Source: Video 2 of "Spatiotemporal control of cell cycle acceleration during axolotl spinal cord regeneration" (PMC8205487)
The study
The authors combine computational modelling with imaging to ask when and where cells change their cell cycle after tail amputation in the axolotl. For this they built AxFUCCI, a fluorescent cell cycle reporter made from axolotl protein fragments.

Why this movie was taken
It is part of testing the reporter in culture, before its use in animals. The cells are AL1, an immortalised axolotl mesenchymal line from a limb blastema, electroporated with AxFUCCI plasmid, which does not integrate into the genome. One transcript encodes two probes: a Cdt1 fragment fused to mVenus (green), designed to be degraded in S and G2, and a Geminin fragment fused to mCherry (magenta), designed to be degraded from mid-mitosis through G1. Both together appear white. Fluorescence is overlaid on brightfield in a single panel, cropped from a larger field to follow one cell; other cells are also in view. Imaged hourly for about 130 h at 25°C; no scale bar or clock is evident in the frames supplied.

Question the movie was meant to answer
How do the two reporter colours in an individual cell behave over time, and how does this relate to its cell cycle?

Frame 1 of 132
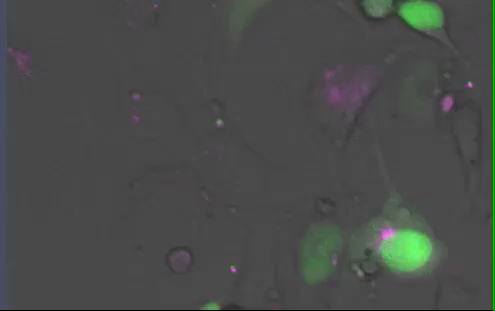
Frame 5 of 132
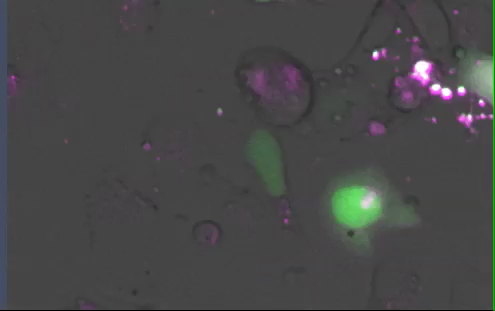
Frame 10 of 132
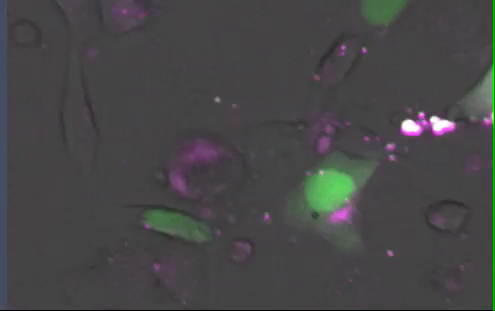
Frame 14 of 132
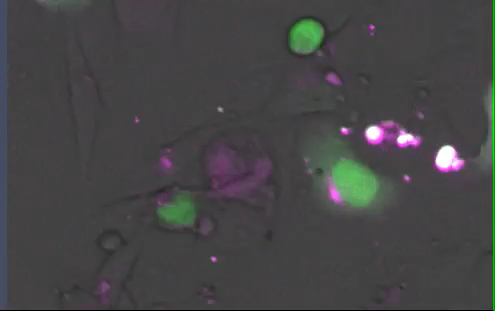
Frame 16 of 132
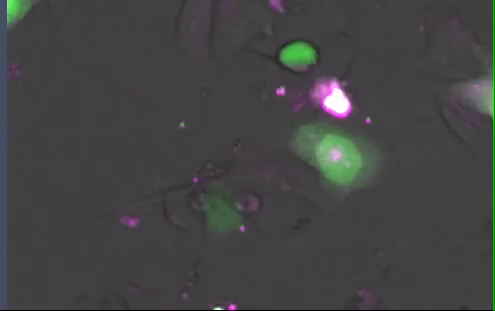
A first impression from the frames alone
A long-lived dark granule at the nuclear rim seems to pass to only one daughter, the one that later migrates. Seen: a small dark dot that excludes mVenus sits at the mother's nuclear edge from the first frames. It changes position around the nucleus, is close to the compact mCherry body around frames 30-41, and can be picked out in many frames up to about 64. It looks ring-like when focus shifts near 41-42. After division a similar dot lies beside the daughter that later migrates (about 75-76, 87-94, 117-132). No equally clear dot is seen beside the stationary sister until perhaps the last frame. The notes do not mention it. Known: indivisible organelles or engulfed particles can go to one daughter. Inference: this is one stable lipid droplet, vacuole, pigment granule or engulfed particle, inherited by one cell. If so, it would tell otherwise identical sisters apart and might relate to their different motility. Its identity across mitosis is not tracked, and one pair cannot link it to migration.

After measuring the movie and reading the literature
One dark speck seems passed to one daughter
In the one cell division filmed here, a dark speck beside an axolotl cell's nucleus is later seen beside only one of its two daughters, as expected if the cell held one particle it could not split, and nothing shows that the speck makes that daughter move.

The decisive step was not seen. In frames 67-71 the dividing cell is round and very bright, and no dot can be picked out. This is one division and one pair of sisters, so identity across mitosis is an inference and a link to behaviour cannot be tested.

On either side of that gap the observation holds. The mother has a dark dot beside its nucleus from the first frames to frame 66, lost by eye only at 12 and 16, faint at 13 and 17-20, and ring-like around 39-46. In several frames it is a dark hole in green cytoplasm, which suggests, but does not prove, that it lies inside the cell. From 72-73 a dot of similar width (6.3 against 6.4 px) lies beside the right-hand daughter, before debris touches that cell at 77, and one remains there to frame 132. Its sister passes the same darkness threshold in 3 of 60 frames, against 48 of 60 for the dot-bearing daughter. Of 40 background tracks, none reached the dot's contrast.

Some measurements weaken the story. Loose dark dots lie close by at 66-73. Some strong dark feature lies near about 30% of random points in frames 73-76, although this counts cell edges and clumps. Two dots flank the daughter at about 116-120. I put the same object before and after at about 75%. What it is cannot be told.

Migration gives no support to a special role. The mother moved both fast and slowly while carrying the dot (14.2 and about 3.5 px/h, not drift-corrected). Measured against a fixed speck, the sisters took similar hourly steps at frames 76-85 (9.0 and 9.2 px) and 85-97 (5.6 and 6.8). Only at 97-105 did they part clearly (19.0 and 4.5). The dot-bearing daughter did already travel further in net terms at 85-97 (36 against 15 px), which runs the other way. With one pair, the dot falls in the faster sister half the time by chance.

Video 3 offers no repeat (0 of 1). The text passages searched and Figure 3 with supplements 1-4 show nothing about the dot.

The nearest opened work shows ingested beads sorting between daughters by chance in macrophage-like cells (PMC2535564); unequal lysosome inheritance with an outcome is known in neural stem cells (PMC8836802). A single particle must go to one side. What is left as new is one unidentified example in an axolotl cell line.

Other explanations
(1) Different particles: the mother's is lost or hidden at mitosis and another attaches to the daughter by 72-73. For: free dots at 66-73 and the 30% chance figure, which overstates the rival because it counts edges and clumps. Against: a compact dot of similar width that then stays about 60 h; 0 of 40 static controls did so. About 20%.
(2) Stuck to the outside of the cell, not within it. For: it often lies at the edge of visible cytoplasm, amid debris. Against: dark hole in green cytoplasm. About 25-30%; compatible with the same object before and after.
(3) The sister has an equal dot out of focus. Against: 57 of 60 frames without a dark point beyond the -8 threshold. About 5%.
(4) Compression or display artefact. Against: it follows the cells for over 100 frames and background tracks do not reach its contrast. Under 2%.
(5) A determinant of motility. Against: equal hourly steps for about 24 h after division and the mother's variable speed; for: larger net displacement at 85-97. About 5%, not testable with one pair.

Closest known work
Nearest: PMC2535564 (opened, passages): in dividing macrophage-like cells ingested polystyrene beads are distributed as chance predicts, and fused phagosomes send all cargo to one daughter. Same: indivisible cargo leaves one loaded and one clean daughter. Differs: known cargo, many divisions, mammalian phagocytes.
PMC8836802 (opened, passages): lysosomes unequally inherited in human neural stem cells, correlated with HES1/Notch activity. Differs: labelled organelle population with a measured outcome.
Not opened: PMC8781846, PMC12033372.
Left as new: only one unidentified natural inclusion in one axolotl AL1 division. Searches in checks returned no such report.

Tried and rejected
Floating debris as the whole explanation: rejected for the long tracks (0 of 40 background tracks), but not excluded for the change-over at mitosis. Debris contact at 77-87 as the source of the daughter's dot: rejected, the dot is there by 72-73. Equal dot in the sister: rejected (3 of 60 frames). Dot causes motility: not supported. Repeat in Video 3: not found. Dropped measures: detector in a check, tracker in a check, crashed null in a check. My first draft said the sister was at background in 59 frames; the measured figure is 57 of 60. Whole-field phase correlation (median shift 6.5 px) mixes moving cells with drift and was not used; the landmark correction rests on one small speck.

